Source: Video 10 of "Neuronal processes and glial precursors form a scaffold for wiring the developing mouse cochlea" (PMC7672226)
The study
The authors image the developing mouse cochlea, fixed and live, to examine how spiral ganglion neurons (SGNs) extend their peripheral processes from the ganglion toward the organ of Corti, and how these processes behave relative to the cells around them.

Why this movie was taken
It is one of a set filming neurons and glial precursors together, here in an area behind the wavefront, that is, behind the most distal SGN processes. The sample is a cultured cochlear explant from a Neurog1CreERT2; Ai14; PLP-GFP mouse embryo, about E14-E14.5, mid-base region, untreated. Red: tdTomato in a random, sparse subset of SGNs, so unlabelled processes may also be present. Green: PLP-GFP in glial precursors. Yellow or orange: overlap of the two signals in the image. A title card comes first, then a single panel. Confocal stacks were taken every 7-14 min at 37 °C with a 60x lens; the printed clock is hh:mm and reads 10:20 at the end. Scale not given.

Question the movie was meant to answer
How do SGN processes and glial precursors behave over time, and in relation to each other, behind the wavefront?

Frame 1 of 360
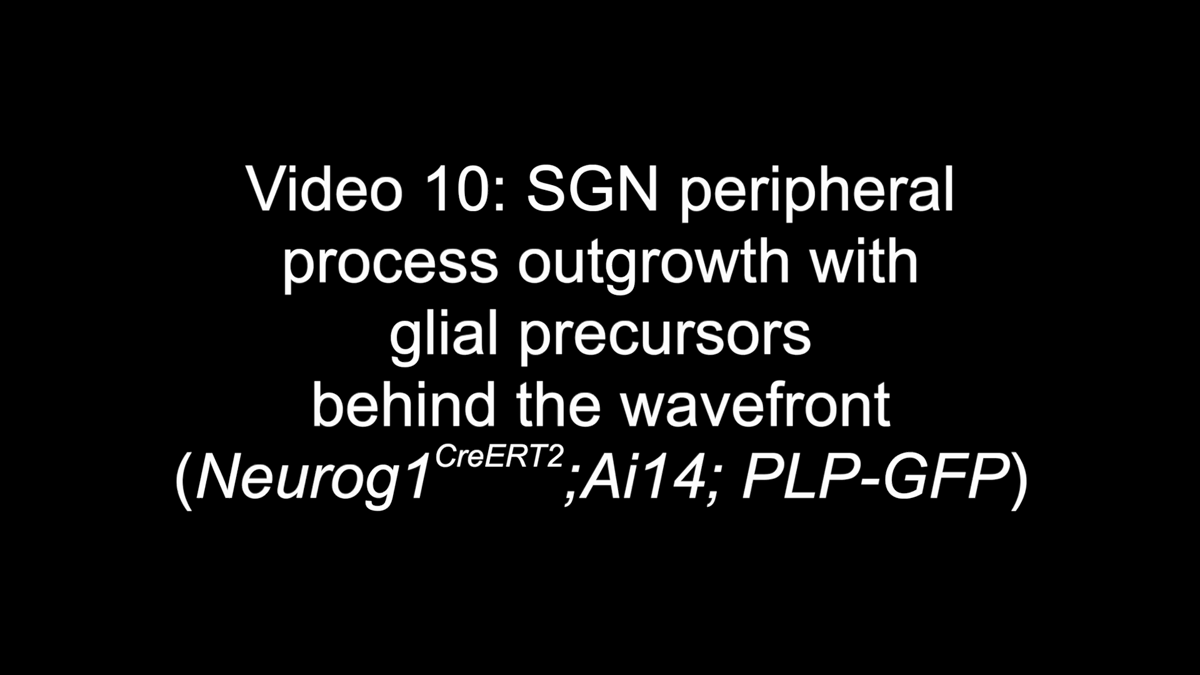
Spiral ganglion neurons are the bipolar cells that carry sound information from the cochlea to the brainstem. Around E14 in the mouse, their peripheral processes are still crossing the mesenchyme between the ganglion and the prosensory epithelium that will become the organ of Corti. Growth cones drive this advance through actin-based protrusion, adhesion and microtubule extension, and later processes can fasciculate on earlier ones to build radial bundles. The glial precursors are neural crest derivatives that will become Schwann cells and satellite cells. In other developing nerves, such cells migrate along axons and depend on axonal signals such as neuregulin-1 acting through ErbB receptors, while also supporting the axons.

Behind the wavefront, a process extends through territory that pioneering processes have already entered, so it could follow neurites, glial precursors or both. Sparse Neurog1CreERT2-driven tdTomato lets single neurons be followed, and PLP-GFP reports the glial precursors; a glial cell that seems to travel alone may still be on an unlabelled neurite, and signal overlap alone will not prove membrane contact.

This frame is only the title card, naming the genotype and the region, so no cell is visible yet and the tissue's starting state cannot be judged.

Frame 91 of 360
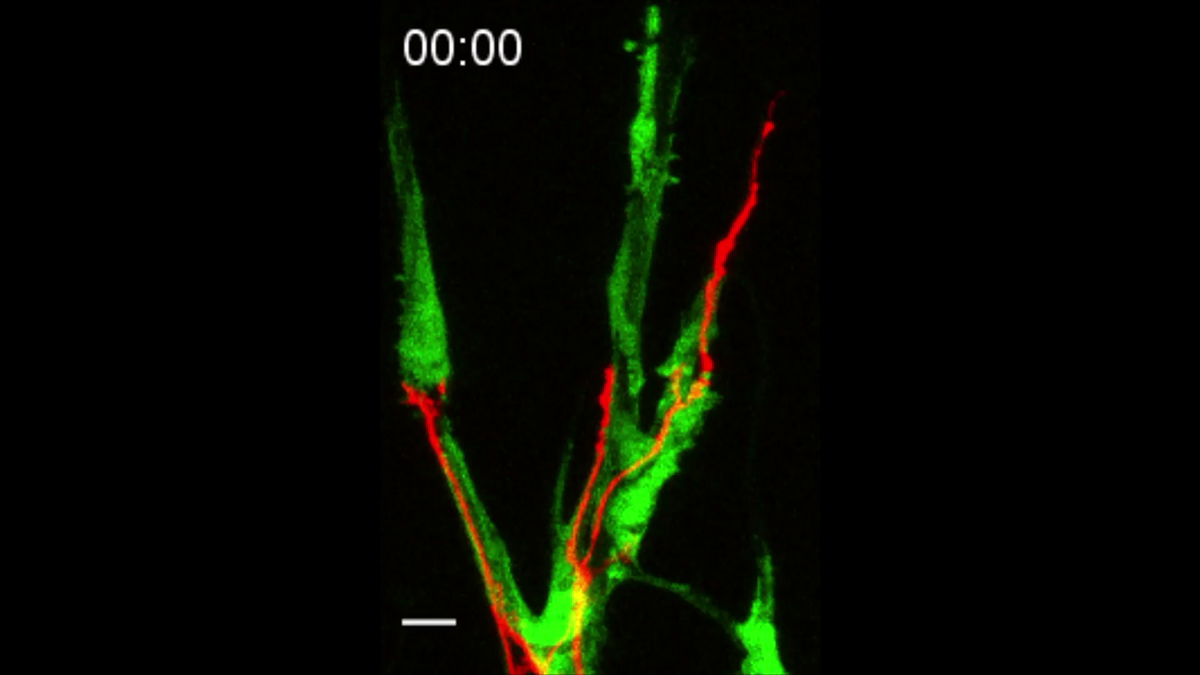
At the start of the recording, the glial precursors already form branching, radially aligned strands, and most labelled SGN processes are growing on or beside them. The processes fan out from a shared trunk, presumably on the ganglion side, so distal is probably away from it. One process ends in a small splayed tip right at the rear of an elongated glial precursor. A second ends in a thickened tip beside the central glial strand. A third crosses a glial cell, gives off short branches there, and a labelled neurite continues well past that cell without obvious PLP-GFP beside it. A hair-thin thread, barely above background, does rise toward that neurite from a glial precursor standing apart from the strands, so the neurite may not be alone.

Obvious glia therefore extend ahead of some growth cones but not all, which fits a permissive substrate better than an absolute requirement. The distal glial strands may themselves lie on unlabelled pioneer neurites. A thin glial extension also links the separate precursor to the nearest strand, probably an exploratory or adhesive contact. One time point shows arrangement only; whether tips follow the glia needs later frames.

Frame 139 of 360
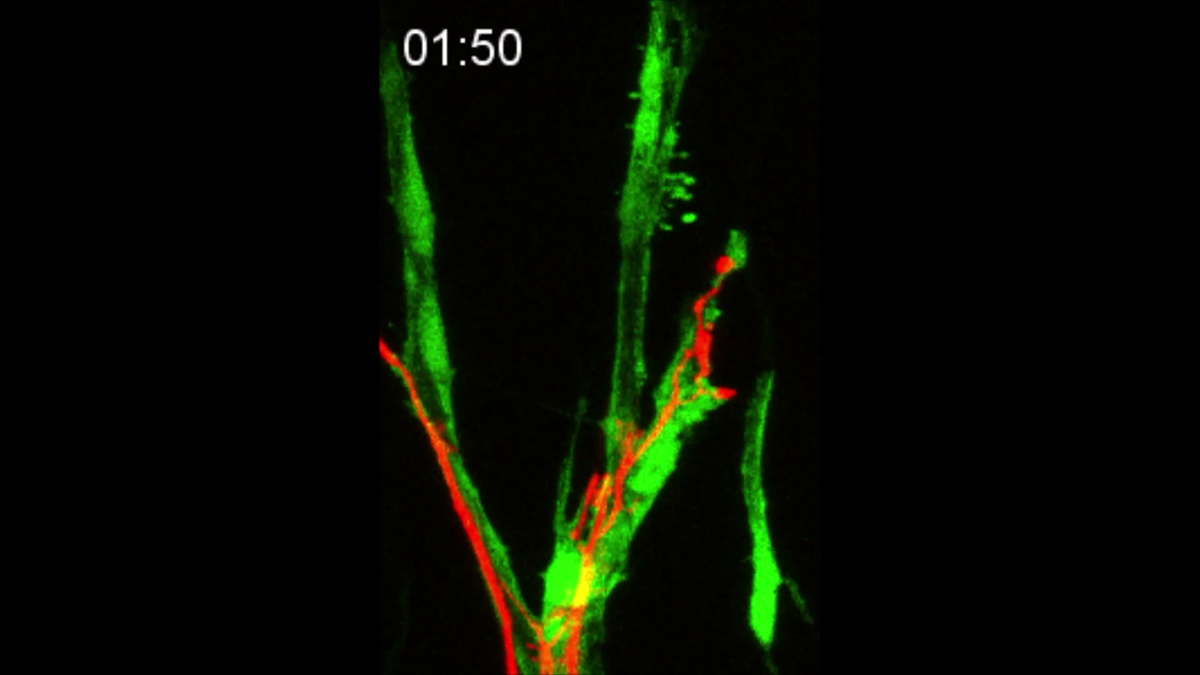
The glial scaffold is being remodelled by division as well as by movement, while labelled processes are pruned in some places and extended in others. The left glial precursor rounds up by 00:30 and splits across the strand by 00:50, so its daughters lie in tandem and re-elongate along it, which adds glia without breaking the track. The process ending at its base does not follow this cell; around the time of rounding it veers off laterally and out of view. A second labelled growth cone then leaves the fork at about 00:40 and climbs beside that first process, so followers are already using the path of neurite and glia.

The neurite that reached beyond obvious glia retracts mostly within the first 50 minutes, then slows where PLP-GFP membrane lies beside it, and by 01:50 glia extends just past its tip. A very faint thread remains along its abandoned route, perhaps a fine glial process or a dim neurite, so it may never have grown unaccompanied. The neurite beside the central strand holds until about 01:10, then shortens, while a splayed growth cone advances over glia to that strand's base. Glial adhesion may stabilise processes, though so few tips cannot prove it. The thin glial bridge detached by 00:30, consistent with a transient contact.

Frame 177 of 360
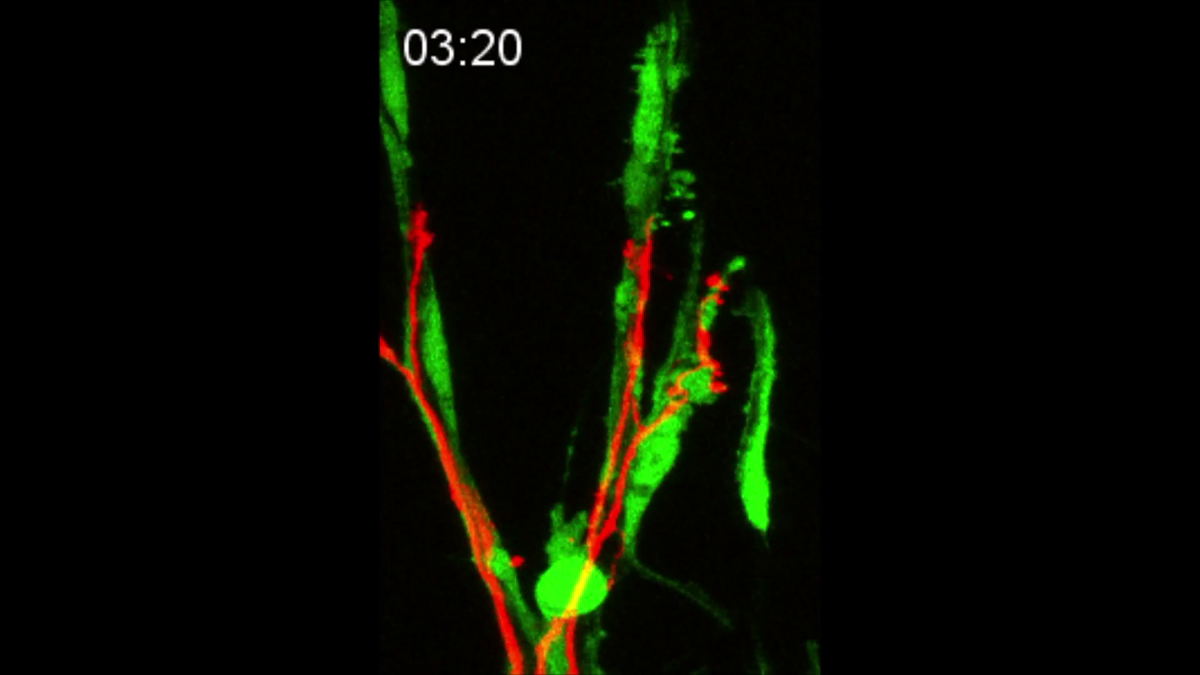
Two SGN growth cones now advance along existing glial strands, the clearest sign so far that glia act as a track. The splayed tip at the base of the central strand climbs along it, quickest around 02:30-03:00, to reach the more distal glial body. On the left, the follower that has been climbing beside the first process reaches its bend by 02:20-02:30. It does not take the lateral turn, but grows past the nearer glial daughter toward the other, which is moving distally. This growth cone thus rides on a neurite, then parts from it where glia offer another path. Unlabelled neurites inside these strands could also guide both tips.

Glial contact does not guarantee growth: the short neurite beside the central strand throws out a side branch, then withdraws by 03:00, and the right-hand neurite stays stalled and knobby. The isolated glial precursor migrates distally up the faint thread that led to that neurite, and a similar trace trails behind it, so it is probably not travelling alone. Its leading end comes close to glial membrane at the neurite's tip at about 02:50-03:10. By 03:20 the basal precursor has rounded, probably for mitosis, while the neurites crossing it remain intact.

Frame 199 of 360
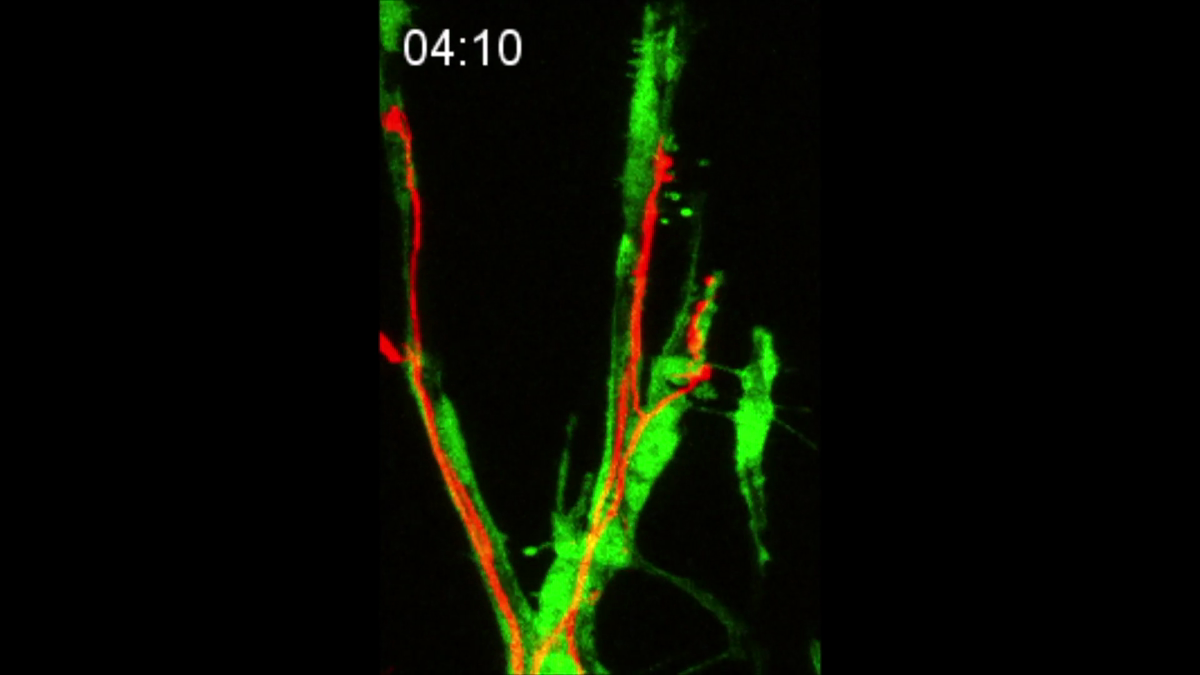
The basal glial precursor was indeed in mitosis. It has cleaved by 03:30, and its daughters flatten back onto the strand and send out fine protrusions, while the neurites crossing them stay intact. Glia can therefore divide without dismantling the tracts they support.

The left growth cone advances fastest until about 03:40, then slows and broadens beside the trailing process of the more distal glial daughter. The nearer daughter slides back toward the ganglion, so the siblings separate and the neurite now spans the thinly covered gap. The growth cone thus keeps to distal glia rather than following the nearest cell, although an unlabelled neurite could carry both. The central growth cone also climbs alongside its distal glial body, mainly before 03:50.

The stalled right-hand neurite loses its loops, and its beaded end looks nearly disconnected by 04:10, probably an early sign of pruning. The isolated glial precursor stops advancing, centres its body and extends several thin processes, one toward that neurite's thickened bend, as if searching for a substrate.

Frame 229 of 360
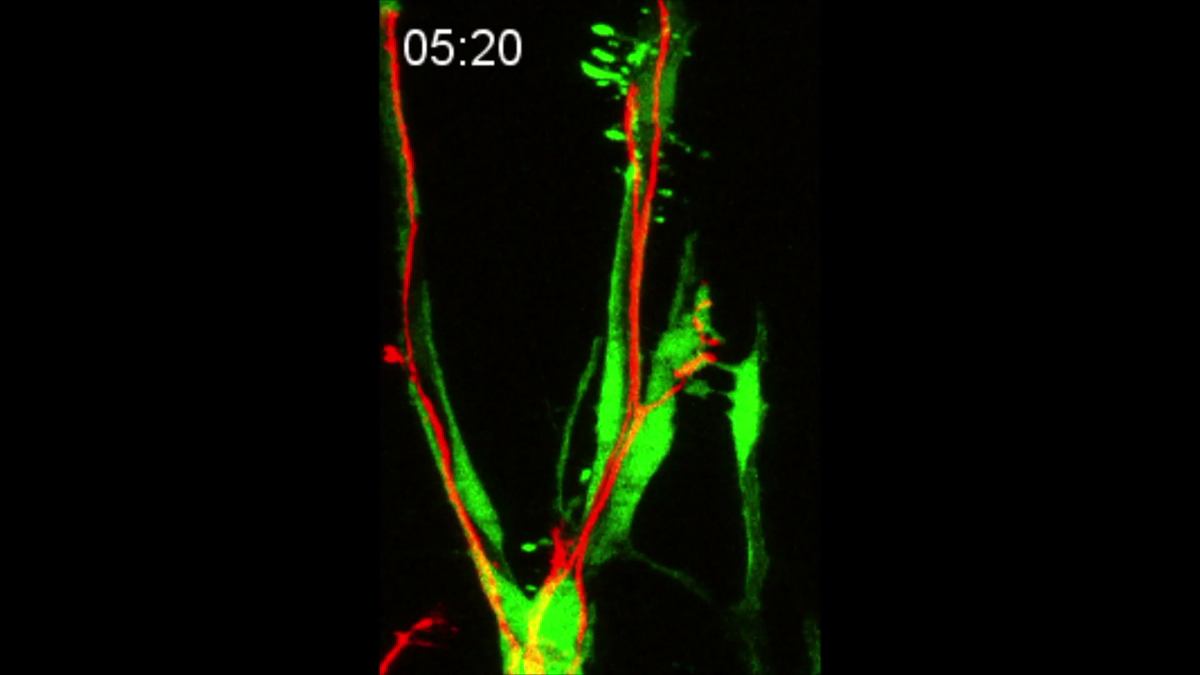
The basal glial division now feeds cells into the tract in both directions: one daughter slides distally along the central neurites, mainly after 04:20, while the other settles back toward the ganglion. Neurites span the gap they leave, and by 05:20 a new growth cone splays there, just beyond the rear daughter, apparently exploring for the next support.

The leading central growth cone passes the distal glial body and leaves view by about 04:50. A second tip separates from its shaft around 04:30 and climbs the opposite side of that glial cell. It is either a branch or a follower that had fasciculated, so neurites and glia probably both serve as substrates. That glial cell thins and leaves bulb-tipped protrusions, perhaps retraction remnants.

The right-hand neurite's end breaks into fragments while its stalk shrinks, supporting pruning despite glial contact. Overlapping signals there could mean glial engulfment but do not show it. Near the left strand's base, another labelled process extends without visible PLP-GFP beside it, so visible glia are not strictly required.

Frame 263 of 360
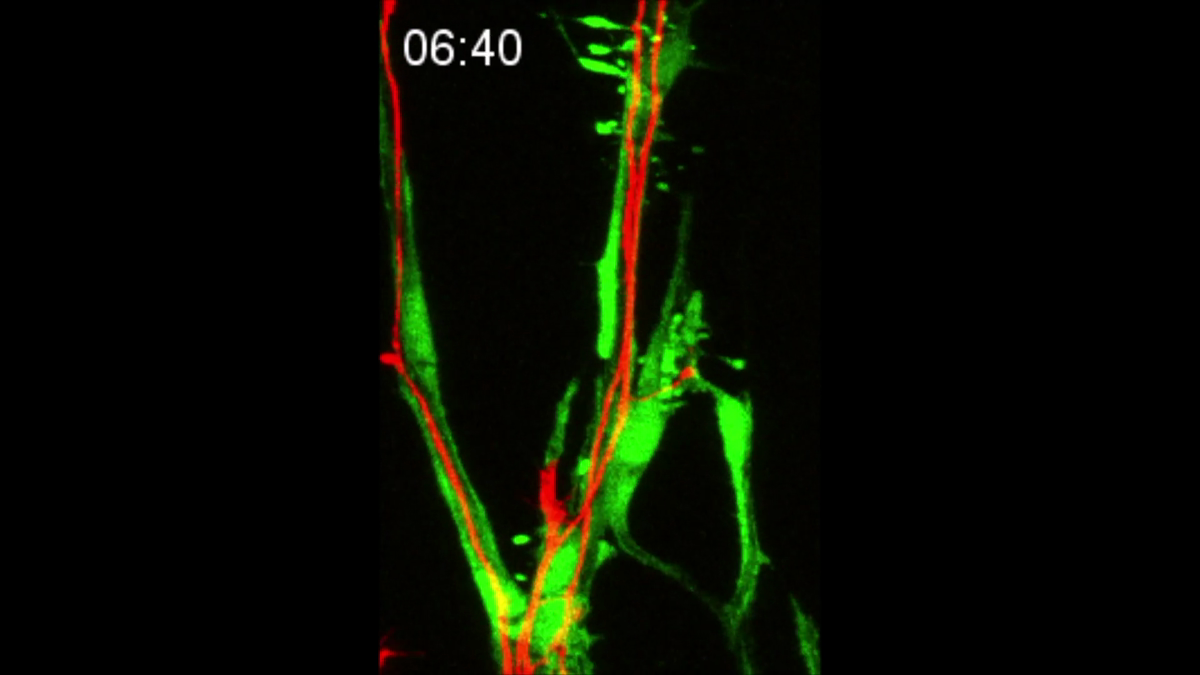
Glial precursors keep being added at the trunk while growth cones sample the membrane they offer. A glial cell just behind the fork rounds up at 05:30-05:50, and by 06:00 a cleft crosses it, leaving two halves in line with the tract. They elongate into the fork from 06:10, so this is probably another division, and the neurites crossing it stay intact.

The new growth cone near the basal fork behaves as if glial membrane were its next foothold. It swings across open space after 05:30, meets a thin, isolated glial process around 06:00 and reaches along it with fine protrusions. It then broadens there instead of advancing, perhaps because that process has shortened and leads nowhere. The second central tip splays beside the distal glial protrusions by 05:40, then extends out of view by 06:00.

Glia also travel along established neurites. The nearer left daughter reverses and moves distally, fastest around 05:40-06:00, and the central glial cell pulls up its rear by 06:40.

The right-hand neurite is now a thin, knob-tipped stalk. Its fragments disappear as the isolated glial precursor thickens its process onto the stump, compatible with glial clearance but not showing uptake. The process that extended without visible glia near the left strand has largely withdrawn, which weakens my case for sustained growth without them.

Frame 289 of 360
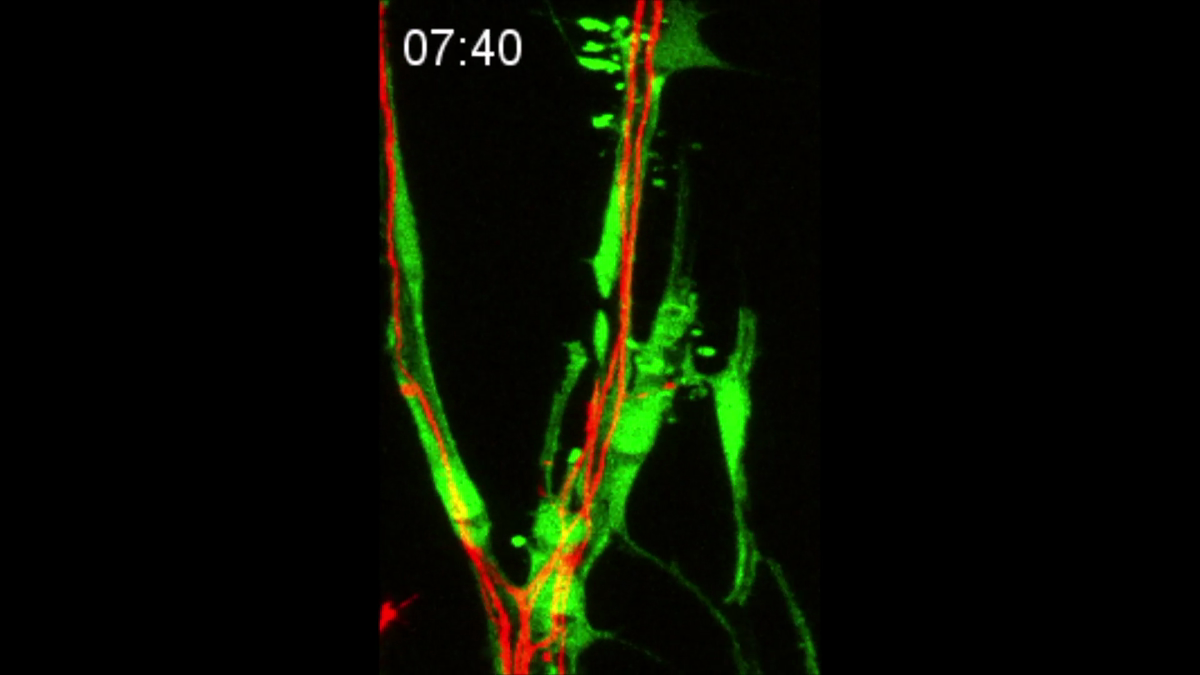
The growth cone near the basal fork gives up its isolated glial foothold and joins the central bundle. It explores both directions around 07:00-07:10: one arm thins to fine remnants on the glial process, while another meets the central strand by 07:20 and then climbs along it. The isolated process lengthens during this time, so its shortening, which I suggested earlier, does not explain the stall. Glial contact alone was evidently not enough; neurite adhesion probably helped, although the bundle offers glial membrane too. A second labelled growth front has meanwhile risen from the trunk to the basal glia, where it lingers just behind the fork.

On the left strand both visible glia slide distally, the rear one at a steady pace after coming up from the trunk. It exposes neurites at the fork that stay intact, so established neurites do not need continuous glial cover, at least briefly. The central glial cell also draws up its rear, leaving a small piece that looks detached.

The right-hand stump thins to a faint, beaded remnant, continuing its pruning. The isolated glial precursor beside it grows a distal process and frees its rear, probably re-polarising to migrate.

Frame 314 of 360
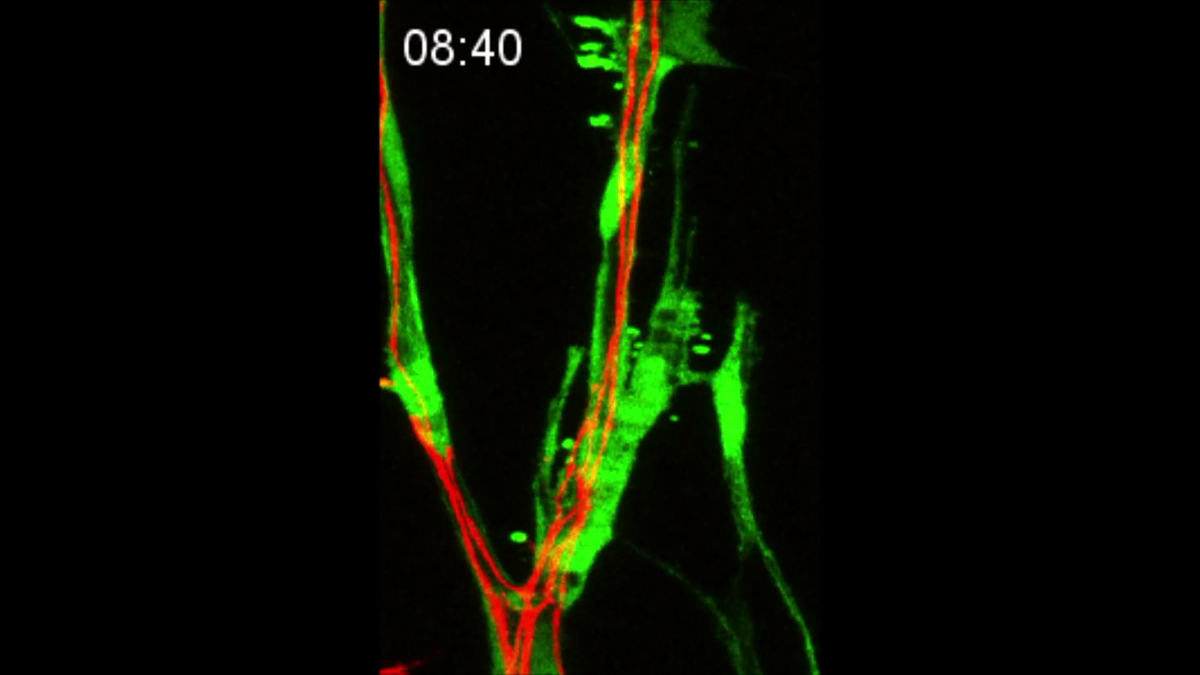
Glial precursors now move up the neurite tracts as loose chains. The rear glial cell on the left strand keeps sliding distally, exposing a longer stretch of labelled neurites that stays intact, so established processes tolerate more than an hour with little visible cover. Basal glia also vacate the fork, chiefly after 07:50, and pack beside the central bundle. A slender glial process meanwhile bridges the gap behind the advancing central cell by 08:40; the "detached piece" I described may have been part of it rather than debris.

Two growth cones on the central bundle now do opposite things. The one that came over from the isolated glial process advances until about 08:00, then thins and slips back from 08:10. The other, from the trunk, splays at the basal glia around 07:50 and climbs past the fork over them. Joining a tract therefore does not guarantee continued extension, and the same tract can support advance and withdrawal at once.

The last labelled pieces of the right-hand stump disappear by 08:40, completing its visible pruning. The isolated glial precursor nearby regains contact at its rear with a long thin glial process by 07:50 and barely moves, which weakens my prediction of imminent migration.

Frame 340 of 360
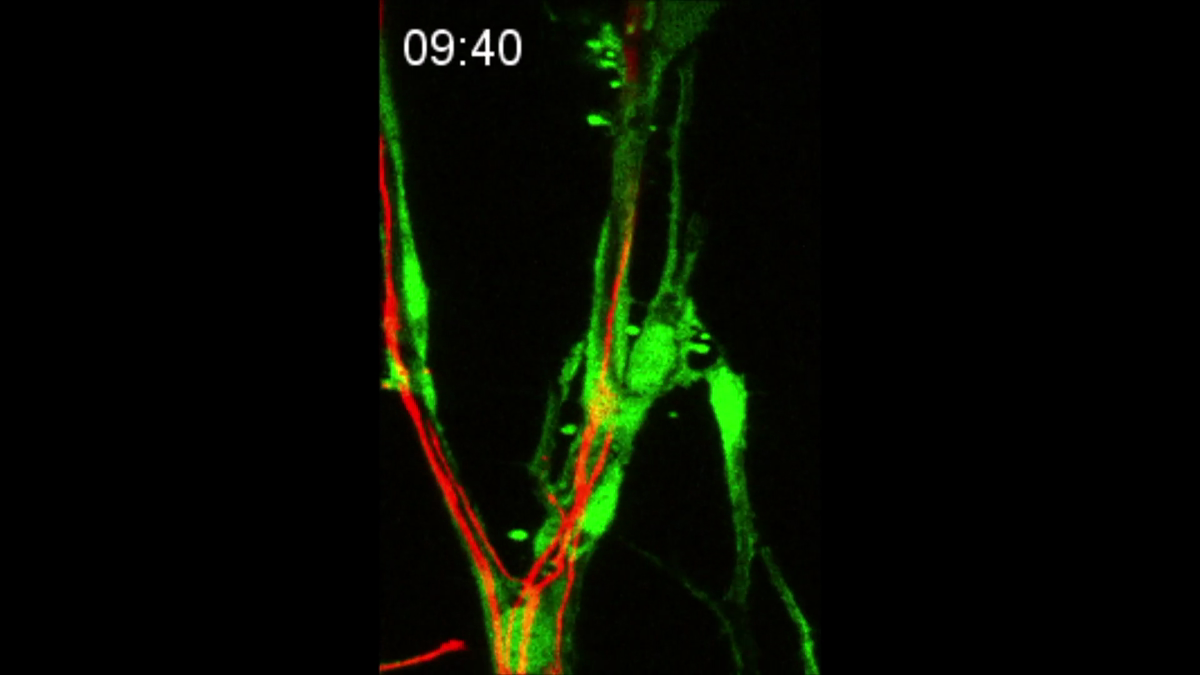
Follower growth cones now advance together with glia along routes that earlier neurites laid down. On the left strand, a thickened labelled tip, probably a late-arriving neurite, climbs beside the earlier neurite while the rear glial cell keeps sliding distally just ahead of it. Centrally, the broad growth cone that came from the trunk climbs over dense glial membrane, fastest after 09:20, splaying sideways as it goes. The growth cone that had crossed from the isolated glial process keeps withdrawing alongside it and by 09:30 is reduced to a short stub near the fork. Sharing the same bundle did not give these two neurites the same fate, so differences within the neurites or in their exact contacts probably matter.

The glial chain loosens as its leading central cell pulls away, while new glia rise from the trunk to refill the fork. The central neurites dim abruptly at 09:40 along their distal stretch, where the glial signal falls too, more likely because they leave the imaged depth than through pruning.

The isolated glial precursor loses its rear contact by 09:00 and withdraws its distal process while staying in place, so its polarity remains unsettled. Near the trunk, another labelled process explores with a branched tip, then extends without visible PLP-GFP beside it, again showing that advance over short distances does not need visible glia.

